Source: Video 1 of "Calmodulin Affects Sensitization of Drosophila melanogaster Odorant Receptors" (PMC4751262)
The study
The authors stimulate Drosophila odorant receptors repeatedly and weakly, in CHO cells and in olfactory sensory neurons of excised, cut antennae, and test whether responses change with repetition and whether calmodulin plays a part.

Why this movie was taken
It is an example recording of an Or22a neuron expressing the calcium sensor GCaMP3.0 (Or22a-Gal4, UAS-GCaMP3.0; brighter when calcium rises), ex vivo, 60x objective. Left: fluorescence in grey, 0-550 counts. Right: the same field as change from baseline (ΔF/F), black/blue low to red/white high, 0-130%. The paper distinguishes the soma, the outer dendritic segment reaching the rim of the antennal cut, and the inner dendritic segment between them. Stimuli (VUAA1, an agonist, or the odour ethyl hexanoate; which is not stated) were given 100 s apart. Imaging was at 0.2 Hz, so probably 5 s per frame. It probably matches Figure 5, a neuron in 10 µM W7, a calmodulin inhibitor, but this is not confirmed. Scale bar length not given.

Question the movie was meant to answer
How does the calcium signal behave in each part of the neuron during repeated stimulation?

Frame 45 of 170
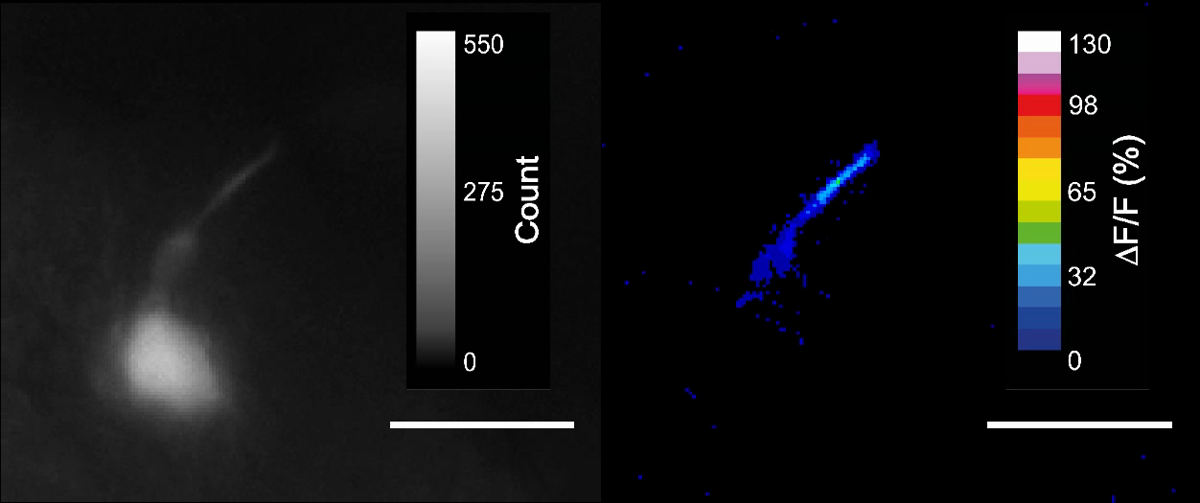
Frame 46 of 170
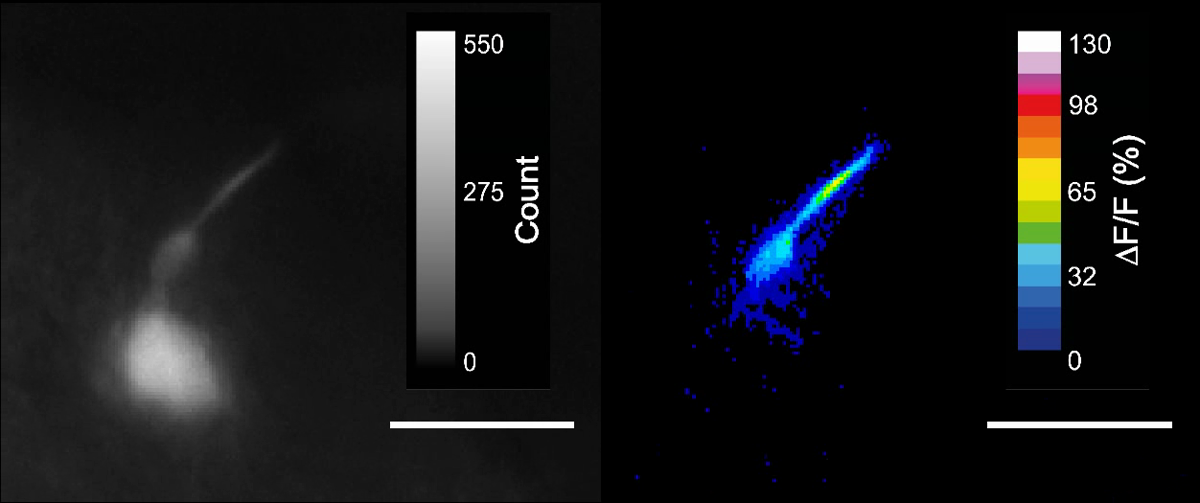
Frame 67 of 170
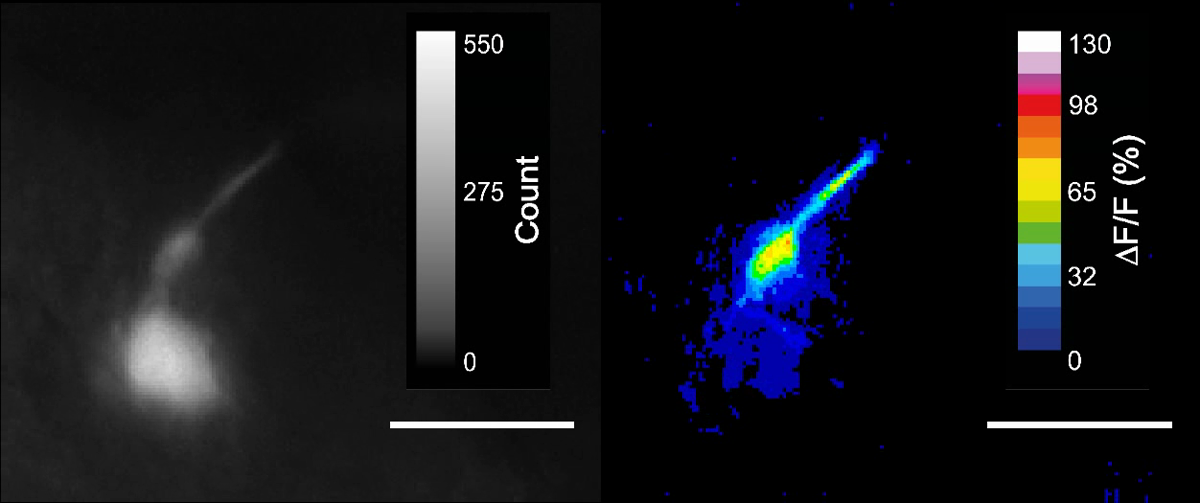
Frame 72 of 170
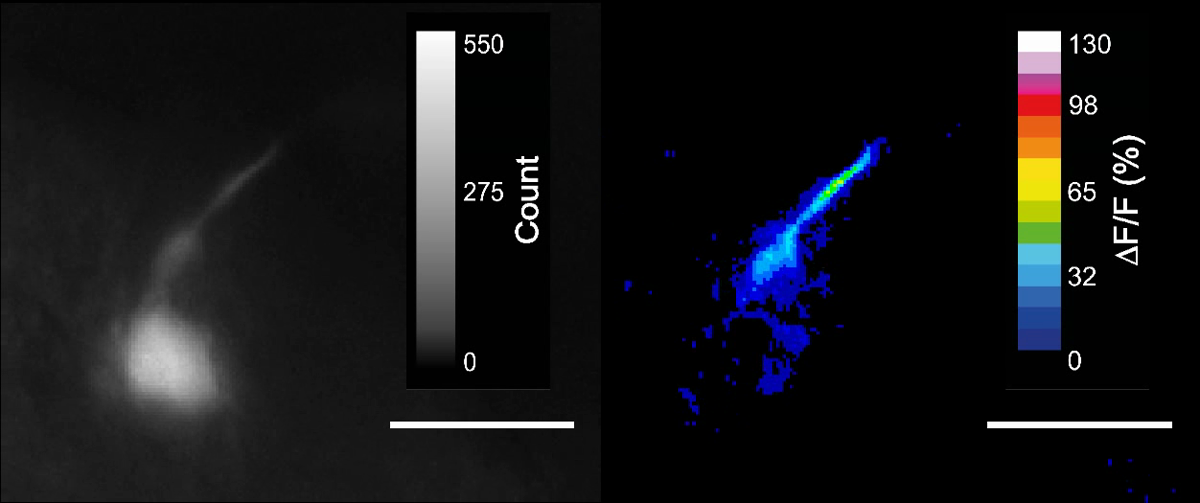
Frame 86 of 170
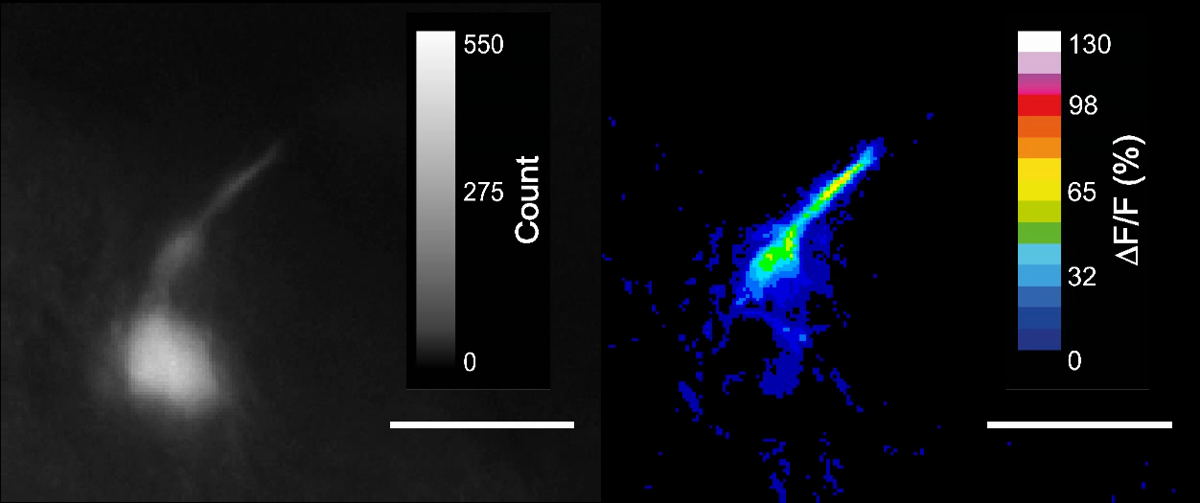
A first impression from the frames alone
The cilium progressively loses the ability to return to baseline and ends locked at a high level. Seen: after the first response the mid-cilium falls to about 10% before the next stimulus. The residue is then about 15-25%, 35-45%, 45-55% and 50-65%, and after the sixth response it stays near 55-75% for the remaining roughly 200 s (if 5 s per frame). Over the same periods the inner dendrite still sheds most of each load. Established: a thin process normally clears quickly because of its high surface-to-volume ratio. Inference: channels stay open longer with repetition, agonist lingers, or extrusion (pumps or the Na/Ca exchanger) weakens. If W7 is present, loss of calmodulin-activated pumping is a specific candidate. A use-dependent, near-latched ciliary state would be a form of memory distinct from larger peaks.

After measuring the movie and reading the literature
Odour-sensing cilium stays bright after repeated pulses
In this one fly neuron, the odour-sensing tip dims back less far after each of six weak odour pulses and ends bright; the paper already plots this in the same cell, and its group averages show it without the calmodulin blocker too.

The cause cannot be tested on this film: there is no washout, blocker, single-pulse control or calcium-insensitive dye. What can be tested is whether the rise is there, and it is, in the one cell filmed.

Each of six pulses raises calcium signal in the outer dendrite, and each time it settles higher. At mid-cilium the floor goes from 12 to 28, 44, 56 and 63% and then stays at 67-69%. It steps up in 5 of 5 comparisons in every whole or mid-cilium measure, and falls during 5 of 5 gaps between pulses, ever more slowly. Slow focus drift alone would not do that.

"Locked" is too strong. By peak brightness the cilium still sheds about three quarters or more of each new increment; integrated brightness shows more loss, from 0.89 to 0.58. The late level drifts slightly down or up depending on the measure. Nor is this only ciliary: the inner dendrite sheds each load quickly, yet its floor reaches about 90-110% late, and the soma ends 14-17% up.

The cell moves, broadens and changes shape. Tracking and axial correction leave the staircase, but size is uncertain, particularly near the tip, where peaks grow as well.

The source paper plots this same cell in Figure 5B, climbing floor and flat ending included. Its group averages for ethyl hexanoate show the same shape with W7 (15 segments) and, larger, without (16). Loss of calmodulin-driven pumping is therefore not needed. With the agonist VUAA1, outer dendrites recover further, though their floor also rises modestly. I favour continued receptor drive, from lingering ester or slow receptor closing, at about 40% (inference). Slow or weakening extrusion is close behind: CALX is concentrated in outer dendrites and inhibited by calcium. Enzymes that clear food esters shorten antennal responses, which makes lingering ester plausible, not shown. A latched memory state is not excluded, but nothing supports it over residual odour.

The paper subtracts the floor when scoring sensitization, and the text I read does not discuss the plateau in neurons; its model figure leaves it out. What remains new is a possible stronger residue toward the tip, seen in one moving cell and open to artefact.

A longer washout or an Orco antagonist during the plateau, with a reference dye, would decide.

Verdict: real, already plotted, cause open, low interest.

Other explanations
1. Loss of calmodulin-activated pumping under W7. For: W7 prolonged VUAA1 decay in antennal OSNs, tau 106 s (PMC7881240). Against: in group means the plateau is as strong or stronger without W7, and VUAA1+W7 ODSs (n=3) return to zero. About 5% as main cause; it may contribute in this cell.

2. Extrusion too slow or weakening, e.g. CALX inhibited by calcium. For: CALX is enriched in outer dendrites; its block cut recovery from 74 to 45%; all compartments accumulate; VUAA1 floors rise too. Against: VUAA1 leaves a smaller residue; inner dendrite decay stays fast. About 30%.

3. Focus, tilt or drift as main cause. For: motion, widening and reshaping; near-tip and integrated peaks rise with the floor. Against: decay in 5 of 5 intervals; tracked peaks stay at 165-179% over pulses 1-5 while the floor reaches 116%; axial correction leaves the staircase; group means agree. About 10%; partial inflation likely.

4. Indicator saturation. It may compress peaks and slow the apparent decay, but the tracked plateau (about 120%) lies below earlier peaks. About 5%.

5. Use-dependent latched receptor state or memory. Not excluded; nothing separates it from residual odour. About 10%.

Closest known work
Nearest: PMC4751262 (source, opened): same neuron and trace, plotted without comment. Left as new: only the measurement detail (step counts, drift checks) and an unproven base-to-tip gradient.
PMC6038709 (opened, passages): CALX in outer dendrites shapes recovery after VUAA1 and its block slows recovery. Same kind of slow recovery; differs in agonist and in two pulses, with no six-step staircase in the passages read.
PMC7881240 (opened, passages): Or22a ethyl hexanoate decay has fast (tau 58 s) and slow parts; W7 prolongs VUAA1 decay. Differs: strong single pulses, or two weak ones scored in cell bodies.
PMC8953358 (opened, passages): mitochondrial calcium and sensitization, floor subtracted; no ciliary plateau in the passages read.
PMC4633494 (opened, passages): loss of esterase EST-6 prolongs antennal responses to food esters. Relevant to lingering ester; mutants and whole-antenna recordings, and ethyl hexanoate itself was not confirmed in the passages read.
PMC5626784 (abstract only): JHEdup esterase, similar idea.

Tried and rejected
Bleaching or field-wide brightness change: too small. Sideways motion alone: ridge tracking leaves the rise. Axial motion alone: corrected series leaves it. Slow upward drift between pulses: slopes negative in 5 of 5 intervals. Display saturation: cilium far below the limit. W7 as necessary cause: control means show the plateau. Dropped claims: a universally fixed ceiling (integrated and tip peaks rise) and a purely odour-specific effect (VUAA1 floor also rises). Exponential time constants for cilium pulses 2-4 were unstable (negative asymptotes) and are not used.

